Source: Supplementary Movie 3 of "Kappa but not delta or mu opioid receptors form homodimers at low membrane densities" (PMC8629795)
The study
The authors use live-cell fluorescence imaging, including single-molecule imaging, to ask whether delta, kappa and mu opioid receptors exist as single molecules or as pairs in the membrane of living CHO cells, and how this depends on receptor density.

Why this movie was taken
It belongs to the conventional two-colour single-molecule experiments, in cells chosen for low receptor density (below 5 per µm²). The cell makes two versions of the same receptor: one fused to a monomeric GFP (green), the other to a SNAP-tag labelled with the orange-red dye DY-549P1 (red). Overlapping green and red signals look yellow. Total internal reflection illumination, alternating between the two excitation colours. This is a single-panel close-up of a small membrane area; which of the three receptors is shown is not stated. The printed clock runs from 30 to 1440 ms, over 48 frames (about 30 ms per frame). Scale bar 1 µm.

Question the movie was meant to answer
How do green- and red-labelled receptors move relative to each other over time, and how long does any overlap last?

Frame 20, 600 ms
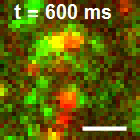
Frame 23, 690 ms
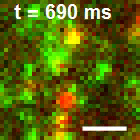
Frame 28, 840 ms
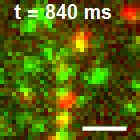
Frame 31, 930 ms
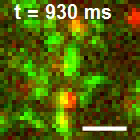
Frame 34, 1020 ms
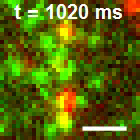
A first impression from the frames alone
An mGFP signal recurs at a fixed offset beside the immobile SNAP receptor. Seen: the SNAP signal stays in place all movie. From about 510 to 1170 ms a small mGFP signal lies on its right flank, roughly 0.3 µm away, in most displayed frames, and again at 1410 ms. The notes describe only mGFP above, to the left of and below it. mGFP favours the upper edge early, the left flank around 900-1020 ms and the lower side later. Inference: the stationary receptor may sit in or beside a small trap or scaffold that holds several receptors at resolvable distances, neither paired nor freely mixing. A long-lived signal that keeps its distance argues against simple passing encounters, though the mGFP is faint.

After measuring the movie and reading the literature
A green receptor parked beside a fixed red one
In one spot of one movie, a green-labelled opioid receptor really does sit almost still for about half a second, a third of a micrometre from a motionless red-labelled receptor, but such neighbours were not commoner than chance in any of five movies, so nothing shows that the two share a trap.

What cannot be tested comes first: no marker for coated pits, caveolae or actin was imaged, so the cause of either receptor's immobility is unknown, and this is one site in one movie.

Opioid receptors in these cells mostly wander, but a minority stand still. The red SNAP receptor below the centre is one: its fitted centre varies by 10-13 nm over 48 frames. The first reader saw a green receptor recur on its right flank, and that is correct. The flank is occupied in 16 of 17 frames from 20 to 36, in 0 of 16 early frames, and again in 6 of 9 late ones. Shifting the frames at random never gives such persistence in 300 runs. The site fills at about frame 20; in 17-19 the signal lies mostly above the red spot, and it is lost or displaced in 37-38 and 41-42.

It is not a ghost of the red spot. A yellow spot in the field shows the channels misaligned by about 54 nm, whereas the flank spot is 318 nm away and absent while the red spot shines early on. It stays within 105 nm for half a second, whereas average diffusion would carry a receptor about 360 nm. By the paper's 125 nm limit it is immobile, as 12-19% of receptors are. The reader is right that this is no simple passing encounter.

The shared trap does not follow, because two stationary objects always keep their distance. The test is whether persistent green sites gather around persistent red ones. Here 7 of 12 red site-windows have one at 182-455 nm, against 54% [17-88%] after small local shifts. None of the five movies exceeds its null: 9 of 20, 255 of 642, 43 of 106, and 62 of 151 in the monomeric control. There is no average green ring around 159 stationary red spots.

Several results cut the other way. Green moves from the top to the left to the lower side, and the late ring around this spot is stronger than at about 99% of positions, though this was sought afterwards, for one spot, and is absent early. Movie 1 falls below chance, unexplained. Planted neighbours show limited power against a rare trap, and this movie's null is wide. A local patch with several holding sites remains open at about 8%.

The paper reports the immobile fraction, discusses coated pits and counts pairs only within 213 nm; Suppl. Fig. 3 could not be viewed. Immobile mu receptors, with nanodomain trapping suggested, are known from PMC7125027. What remains is a real but ordinary pair of immobile neighbours.

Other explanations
1. Shared local trap or scaffold, about 13%. For: persistent sites on four sides at different times; green ring-minus-outer at the 91st percentile of positions in frames 17-39 and the 99th in 40-48, only 1.2% and 0.6% of positions matching both ring criteria. Against: chosen after seeing, one spot, heavily overlapping positions, 10th percentile in frames 1-16; 0 of 5 movies show an excess. Needed but impossible here: clathrin, caveolin or actin marker, bead registration, longer raw movie.
2. Passing mobile receptors, about 4%. At the paper's D of 0.065 µm²/s rms displacement over 510 ms is about 360 nm (inference), so one diffuser should not stay within 105 nm; serial visitors to one point are not wholly excluded.
3. Registration error or crosstalk of the SNAP spot, about 2%. SNAP is on all movie but flank signal is present in 0 of 16 early frames; measured offset is 54 nm and mostly the other way. Chromatic shift is uncorrected and varies over the field, so the exact distance is uncertain by tens of nm.
4. Noise, about 1%.

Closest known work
Nearest, opened (passages): PMC7125027, mu receptors on living cells, 22±2% virtually immobile, attributed to small nanodomains or immobile structures, plus short-lived homodimers. Same: immobile opioid receptors. Differs: no fixed neighbour distance in passages read.
PMC8629795 (source, opened): immobile fraction reported; no immobile neighbours at 0.3 µm.
PMC6514008 (opened, passages): quantum-dot mu receptors, immobile and mobile before drug; mobility state does not predict clathrin co-localisation. Differs: one receptor colour, no neighbour geometry.
PMC5691105 (opened, passages): transient immobilisation of GPI-anchored proteins in CHO-K1 cells. Different proteins, smaller areas.
Not opened, abstracts only: PMC5913388 (transient D2 dimers), PMC7060040 (KRas in nested domains).
Left as new: only the one-spot geometry, which chance explains.

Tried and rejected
Rejected: noise (background patches and per-frame shifts); offset artefact (yellow-spot registration).
Neighbour count: detector finds the flank site itself at (20,25) and (20,24). Random positions anywhere gave control Movie 7 a slight excess, 0.43 against 0.34, and Movie 4 0.42 against 0.38; with the local-shift null both vanish (Movie 7 41% against 29-44%, P 0.14; Movie 4 41% against 30-49%, P 0.49), so uneven density is a likely cause.
Went against my reading: the late ring; Movie 1 below its null; correlation of flank with SNAP position 0.66 in y but -0.06 in x over 17 frames, where SNAP motion is only 10-13 nm, so weak evidence of linkage or shared stage jitter; limited power: planting neighbours at about 30% of static red spots raised the Movie 1 fraction from 0.34-0.47 to 0.50-0.55, which only reaches about the null. Movies 2 and main have only 3 whole-movie static red spots each, too few for averaging. Windows of one movie reuse the same spots, so counts are not independent receptors. Movie 1 is at native pixels with compression; Movies 4 and 7 are two-fold enlarged.

